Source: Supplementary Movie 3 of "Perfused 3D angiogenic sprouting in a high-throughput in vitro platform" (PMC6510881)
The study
The authors culture human endothelial cells (HUVEC-VeraVec) as tubes in a microfluidic plate, against a collagen-1 gel without artificial membranes, and test how the cells respond to gradients of angiogenic factors. A rocker drives bidirectional flow through the channels.

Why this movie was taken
It follows one microfluidic unit in transmitted light, with no fluorescent marker. Three horizontal channels are seen: a perfusion channel seeded with cells (top), the collagen gel channel (middle) and the opposite perfusion channel (bottom), separated by small ridges called PhaseGuides. Vessels are normally grown for 3 days before factors are added on the gel side, opposite the vessel; the main cocktail is VEGF, PMA and S1P, but the mix used here is not stated. The text links this movie to a later switch back to the original culture medium, low in growth factors; the frame of the switch is not marked. Nine frames; interval and scale are not given.

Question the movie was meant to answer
How do the endothelial cells and the gel region change over time under these changes of medium?

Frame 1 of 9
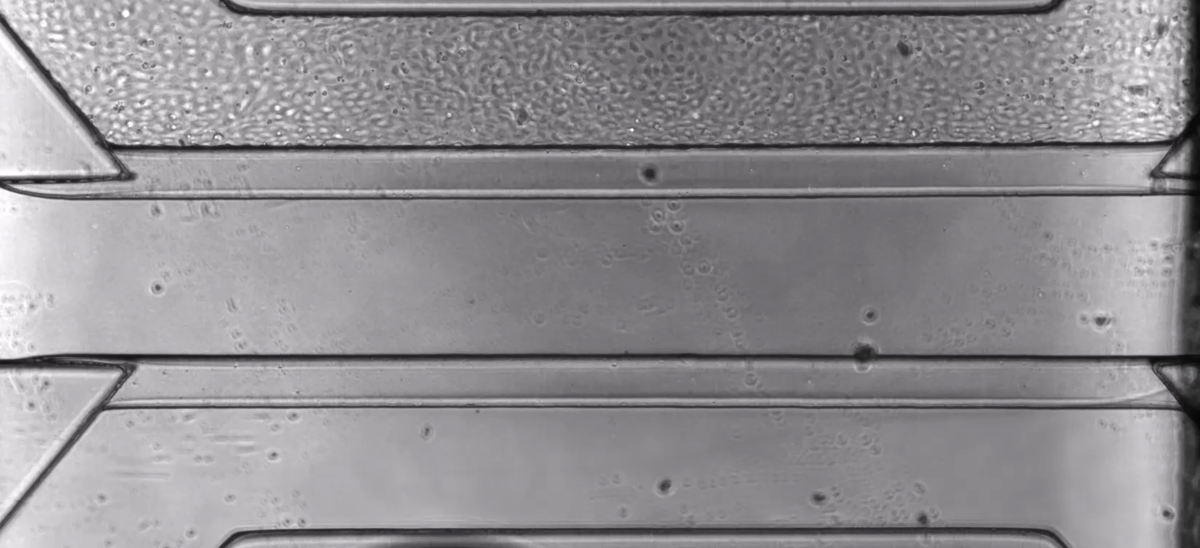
The endothelial cells have formed a quiescent-looking sheet that fills their perfusion channel, the confluent state from which sprouting would have to begin. Transmitted light shows closely packed cells, cobblestone in the middle and drawn out along the channel near the gel-side border, perhaps guided by that edge or by flow. A few round, bright cells could be dividing, dying or loosely attached.

In this culture, the cells line the channel as a tube, held together by junctions and pressed directly against collagen-1, while rocking drives medium back and forth past them. With no membrane in between, factors loaded in the opposite channel can diffuse through the gel and reach the basal side of the endothelium as a gradient. In other work, VEGF selects tip cells that loosen their junctions, degrade matrix and lead stalk cells; PMA activates protein kinase C and promotes proteolysis, and S1P supports migration and junction control. The experiment asks whether such cues draw the cells into the gel, and what happens when low-factor medium returns.

So far, no sprouts cross the border: the collagen is free of organised cells, and its scattered round specks look unconnected to the endothelium. This is probably the vessel before, or very soon after, stimulation.

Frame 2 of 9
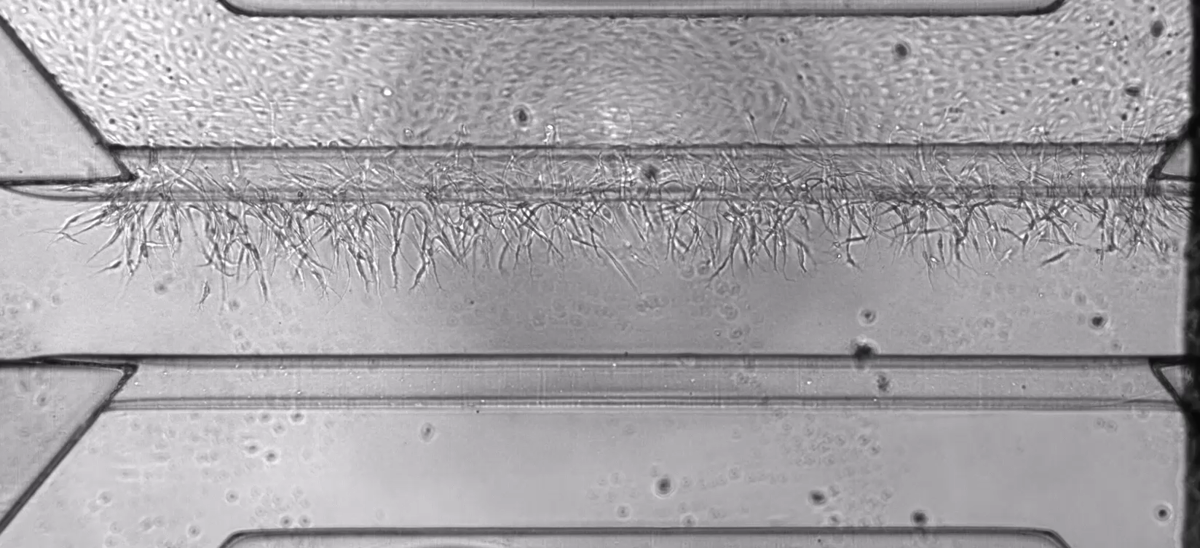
The endothelium has switched from a resting lining to collective invasion: along the whole border, elongated cells and multicellular strands have crossed the ridge, most tips lying a little short of halfway across the collagen and the longest, left of centre, about two-thirds of the way. This supports reading the first frame as before, or just after, stimulation.

The leading cells taper into fine processes pointing toward the opposite channel, as tip cells do when sensing a gradient and pulling on matrix. Behind them, thicker strands branch and appear to join, probably stalk cells following through tracks cut by proteases. A few spindle cells look separate from any strand, perhaps because PMA-type stimulation loosened junctions, though their connections may lie out of focus. Lumens cannot be judged here.

The parent sheet still looks continuous, with many cells more elongated, so division or rearrangement probably replaces those that leave. The direction fits attraction by factors from the far side, but collagen lies only on this side, so direction alone does not prove chemotaxis.

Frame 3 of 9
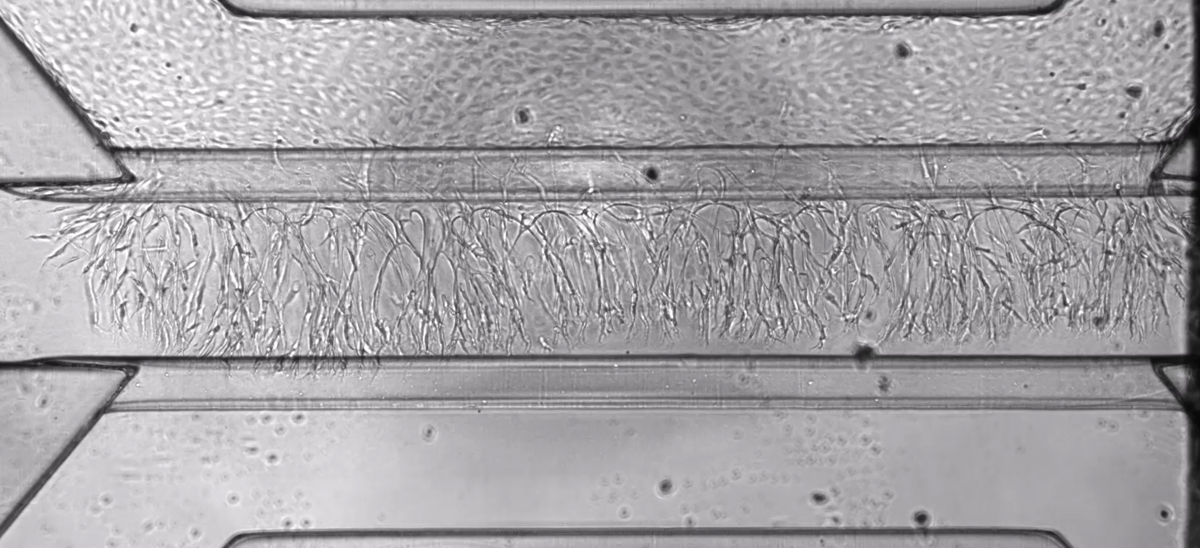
The sprouts have kept invading and now span most of the collagen, with some tips left of centre already reaching or crossing the far border while others stop just short. Most strands run nearly parallel toward the factor-side channel, which suits continued guidance by a gradient, though pulling could also align collagen fibres into tracks.

Behind this front the network is being reorganised. Near the parent vessel, the tangle of short cells has given way to fewer, smoother strands, many joined by arches between neighbouring sprout bases, and fewer elongated cells cover the ridge. Cells have probably moved forward while the remaining strands fused or were pruned; focus may add to the clearing. Some arching strands look wide enough to be tubes, but open lumens remain unproven.

The parent sheet stays confluent, and its central cells look broader and more cobblestone-like, perhaps having spread to cover space left by emigrants. Nothing yet suggests that withdrawing factors has halted invasion.

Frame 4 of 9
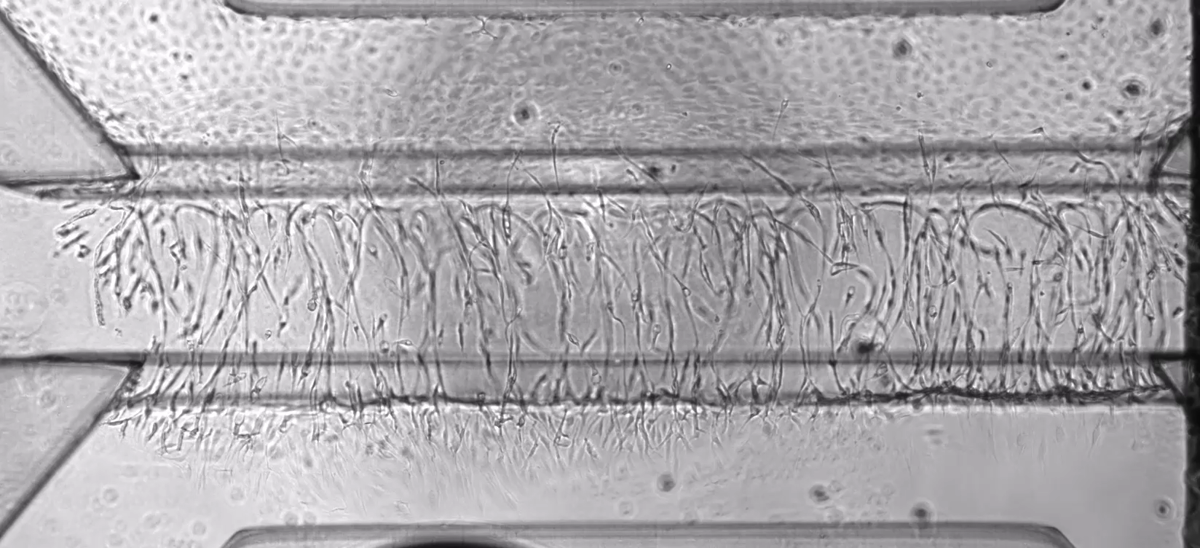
The endothelial cells have completed their crossing: strands now span the whole collagen, pass the far ridge and release cells into the opposite channel. Spindle cells fan out there, farthest left of centre, where tips led before; on the right, many still crowd a dark band at the border, perhaps piling up where matrix ends. Beyond it the cells leave the gel's gradient, so they are probably spreading on the channel surface.

Behind them, the network has thinned into fewer, longer, smoother strands with clearer collagen between. Arches near the parent vessel persist in place, suggesting that established connections are being kept while side branches merge, retract or empty forward. Small rounded cells and a granular strand at the left end hint at some death, though focus has shifted. Such pruning could reflect maturation or factor withdrawal; the frame cannot separate them.

The parent sheet remains covered. The vessel and far channel are bridged by cells, but a perfusable lumen is unproven.

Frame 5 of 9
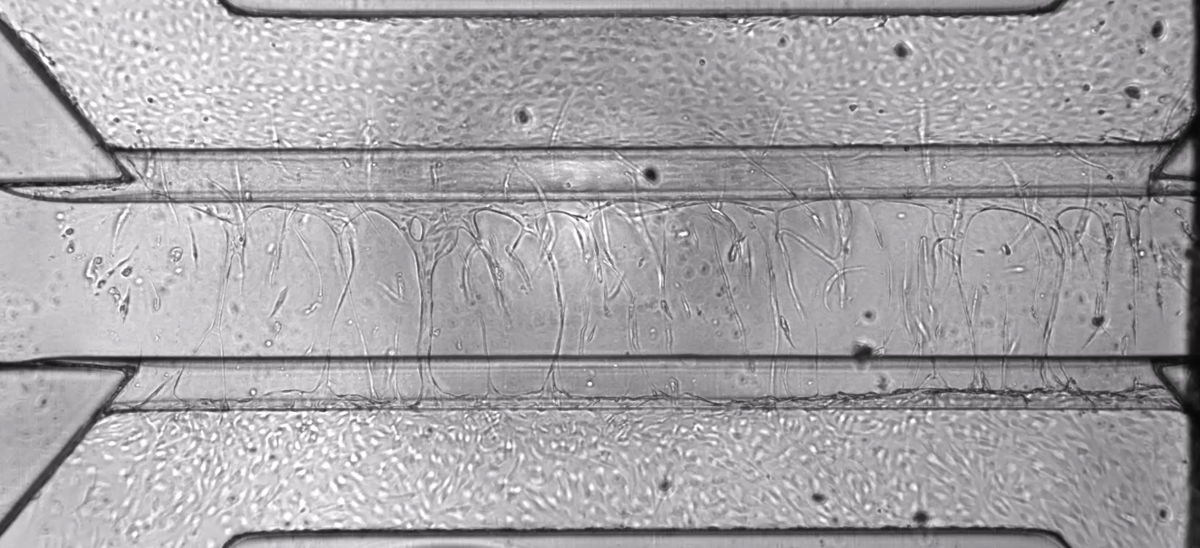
The endothelial cells that crossed the gel have founded a second sheet: they now cover the visible opposite channel out to its far wall, where frame 4 showed only a fringe near the border. This supports the idea that they were spreading on the channel surface, probably by migration plus division. Many are still spindle-shaped and variously oriented, so this layer looks less settled than the parent lining.

Meanwhile the network in the collagen has been heavily thinned, though not lost. Roughly fifteen long, smooth strands still reach the far border, several with flared feet, and arches persist beside the parent vessel, while most of the crowded parallel strands are gone. At the left end, the fan of sprouts has broken into rounded, isolated cells, which favours regression and death there. Elsewhere cells may also have moved out into either channel.

Selective loss fits withdrawal of survival and protease-inducing factors, with spanning strands perhaps stabilised by tension or flow, but the medium switch is unmarked and flow is not visible. A second unit in the same study thins about as much at this stage, so thinning may simply follow once cells bridge to the far channel.

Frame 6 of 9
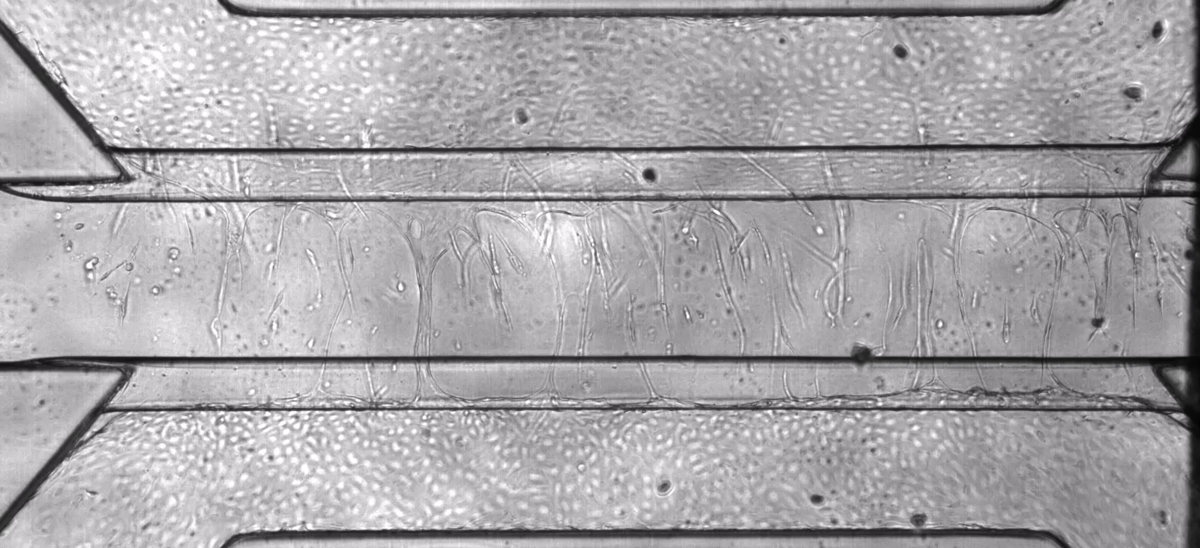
The second endothelial sheet is settling into a resting lining: cells in the opposite channel, spindle-shaped and variously oriented one frame ago, now look shorter, rounder and more evenly packed, like the parent layer. They have probably filled the free surface, so contact inhibition and VE-cadherin junctions restrain migration, and falling growth-factor or PMA signalling would push the same way. A slight focus shift may exaggerate the rounding. At the two corners nearest the gel, the sheet's edge now shows as a dark line lying just off the wall, a first hint that the layer is rounding off its corners or lifting.

In the collagen, the cells are now consolidating more than invading. Most spanning strands persist, and one right of centre now joins the far border with a clear flared foot where only a faint trace was visible before, so a connection has either strengthened or come into focus. Others have lost their anchor: the leftmost strand, forked and reaching the far border one frame ago, now ends blindly inside the gel in a swollen tip. So reaching the far side does not by itself protect a strand. Several strands show paired parallel edges, consistent with tubes, though lumens are unproven. Blind-ended sprouts and isolated cells remain, with no clear new tips, and the left end stays broken into rounded cells. Pruning is partial and appears to be slowing.

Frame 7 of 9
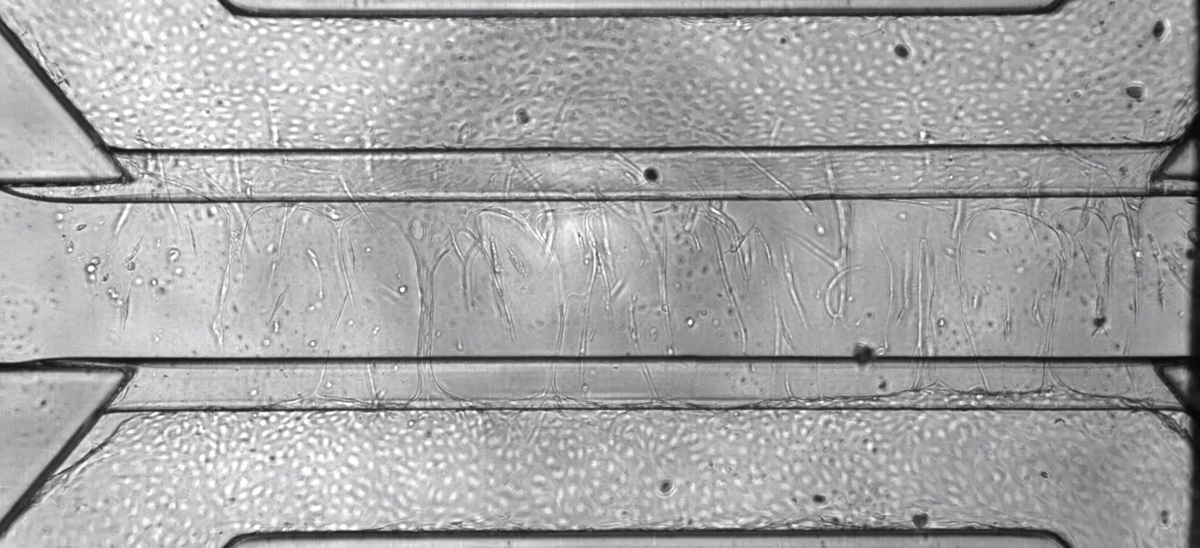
The endothelium is now mostly maintaining what it built: nearly all spanning strands, flared feet and arches keep their positions, and the blind sprout with a swollen end at the left has not advanced. With no advancing front, invasion has probably lost its drive, as expected if VEGF and PMA signalling has fallen, although contact with the filled far channel could also quiet the cells.

Unattached cells are still being lost at the left end. One spindle cell there has shortened beside its rounded neighbour, leaving a small compact body where its process had extended, which suggests retraction or fragmentation and probably anoikis-like death. Right of centre, a curved sprout and its straight neighbour, which were already converging, now close into a loop at their tips. This is probably a new anastomosis, though the two could still lie at different depths.

Cells in the far-channel sheet look broader and more cobblestone-like, continuing its settling, although focus contributes. Its rim, however, is coming loose: a folded edge now cuts clearly across the left corner, a thicker one crosses the right corner, and low ripples run along the outer wall. A joined sheet under tension would lift first at corners, where it has to bridge an angle. Perfusion remains untested.

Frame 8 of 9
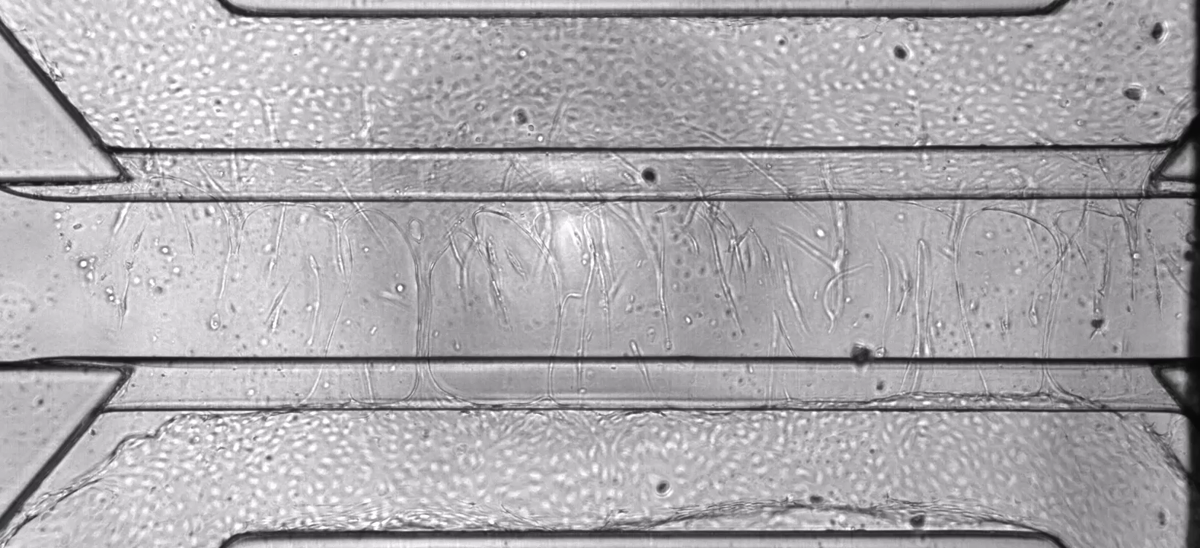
The endothelial layer in the far channel is now peeling away from its walls in earnest. Its wrinkled rim, a fold at the corners and low ripples along the outer wall one frame ago, has drawn well inward at the left corner, emptied part of the right corner and bowed off the outer wall by up to about a fifth of the channel's width. The cells within stay closely packed, so the layer is probably peeling as one sheet, with actomyosin tension on joined neighbours exceeding adhesion to the wall. Weaker adhesion, or a cell tube rounding off its corners, would look similar.

In the collagen, most anchored strands and arches hold. The blind sprout at left, however, has shortened by nearly a third of the gel's width and thinned, and its swollen tip is now a separate rounded body, suggesting retraction with tip-cell detachment or death.

Isolated cells differ in fate. At the left end, the compact body left by the shortened spindle cell stays compact, and the rounded cell near it has shrunk to an irregular granular remnant, which favours death. Yet a short cell farther in, next to another spindle cell, has drawn out to about twice its former length, so detachment alone does not doom every cell, and motility persists without a clear advancing front.

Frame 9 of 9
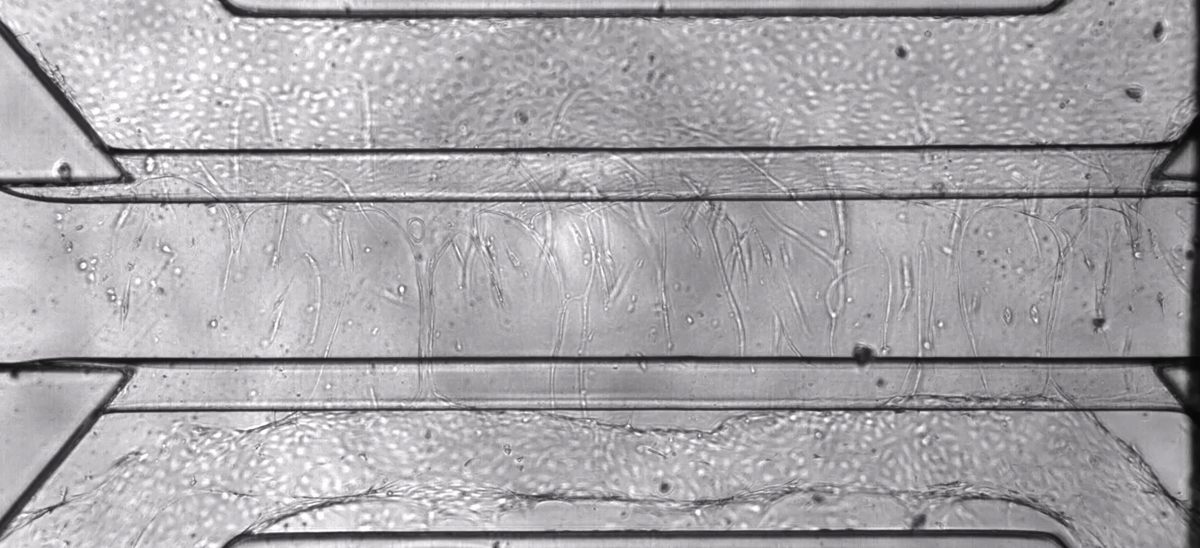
The far-channel endothelium is contracting further as one joined sheet: its folded rim has pulled off most of the outer wall, cleared a larger right corner and, in the middle, also come away from the gel-side border, so that there it spans only a little over half the channel. Its cells still touch, so junctions are probably holding while actomyosin tension overcomes adhesion to the channel. At the right, rim cells have lined up into a taut-looking cable continuous with the spanning strand's foot, whose fork has narrowed, suggesting the strand now bears that load. The parent lining stays attached, so a general loss of adhesion is unlikely. Medium change, flow and wall adhesion remain possible triggers.

The peeling also undoes connections. Where the sheet has left the border, strands now stop at the ridge without the flared feet that joined them to it, and a few others right of centre no longer reach across. In the collagen most strands persist, and two arches at right now meet at a clear junction. Single cells beside them have lost long processes and become compact, as withdrawn migratory signals might cause, although focus contributes. The looped sprouts right of centre now send a single thin process to the far border, so directed extension has not stopped everywhere.

Overall, much of the network outlasted invasion and partial pruning, but some of its links to the far sheet are being lost, and perfusion and the cause of quieting remain unproven.

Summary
Endothelial cells change between a junction-bound lining and invasive sprouts, probably according to growth-factor signals, matrix and neighbour contact. Time is known only by frame number. In frame 1 a confluent sheet lines its channel and the collagen holds no organised cells. By frame 2 cells invade along the whole border, led by tapered tips, and by frame 3 near-parallel strands span most of the gel, the first reaching the far ridge. In frame 4 cells emerge into the opposite channel, and by frame 5 they cover its visible area as a second sheet, while the network thins to fewer, smoother strands and arches. In frames 6 and 7 that sheet becomes more cobblestone-like while its rim begins to lift at the corners, the invading front stalls and most connected strands hold, though the leftmost loses its anchor. In frames 8 and 9 the second sheet pulls widely off its walls, probably because contractile tension exceeds adhesion, while the parent lining stays attached; strands lose their feet where the sheet leaves the gel border. Open lumens and perfusion were not shown in this unit.

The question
The movie answers partly. It shows clearly that the cells shift from a resting sheet (frame 1) to directed invasion (frames 2 and 3), cross the gel and colonise the far channel (frames 4 and 5), then stop advancing as a front while the gel network is partly pruned and a remnant persists (frames 5 to 9). This fits stimulation followed by return to low-factor medium, but the switch is unmarked and the cocktail unstated. A companion unit from the study (file MOESM7) helps. It invades, crosses and thins in nearly the same frames, so that thinning is not peculiar to this unit. The two then diverge: the companion's gel fills again with cells and its far sheet stays on the wall through frame 9, whereas here the gel stays sparse and the sheet peels. If the companion was kept in factors, low-factor medium would explain the quiet gel, but its treatment is also unstated and this is one unit of each. Filling of the far channel, a fading gradient or culture age could also quiet the cells. Focus changes limit judgement of strand loss, and transmitted light cannot establish lumens, junctions or death.

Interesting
The second sheet contracts and peels while the parent lining holds (from frames 6 and 7, strongly in 8 and 9). The younger layer may have weaker matrix adhesion or higher tension. In a later protocol for this assay the seeded channel is coated with fibronectin first (PMC7370283); if only the parent channel was coated here, the far cells had less to hold. The retraction is clear, the cause uncertain. Inhibiting ROCK or myosin, or coating the far channel with fibronectin, should reduce peeling if tension or adhesion matters.

Arches link neighbouring sprout bases by frame 3, and several outlast most parallel strands. They may be early anastomoses stabilised by junctions or flow. I am fairly sure they persist, but not that they are tubes here. In other units of the study (file MOESM6), after connection a fluorescent tracer fills the far channel within minutes while the gel stays mostly dark, so similar strands can carry fluid. Confocal VE-cadherin imaging, tracer perfusion of this unit and stopping the rocker would test this.

Strands anchored at both ends often outlast blind sprouts, but not always: one lost its far anchor by frame 6 and then retracted. Isolated cells also differ, some dying back at the left end, one doubling in length in frame 8, others compacting in frame 9, and a looped pair of sprouts still sends a process to the far border. Connection may favour survival without being essential or sufficient. Confidence is moderate, since links could lie out of focus. Mosaic labelling with a caspase reporter, plus laser cutting of one anchor, would separate death, retraction and emigration.

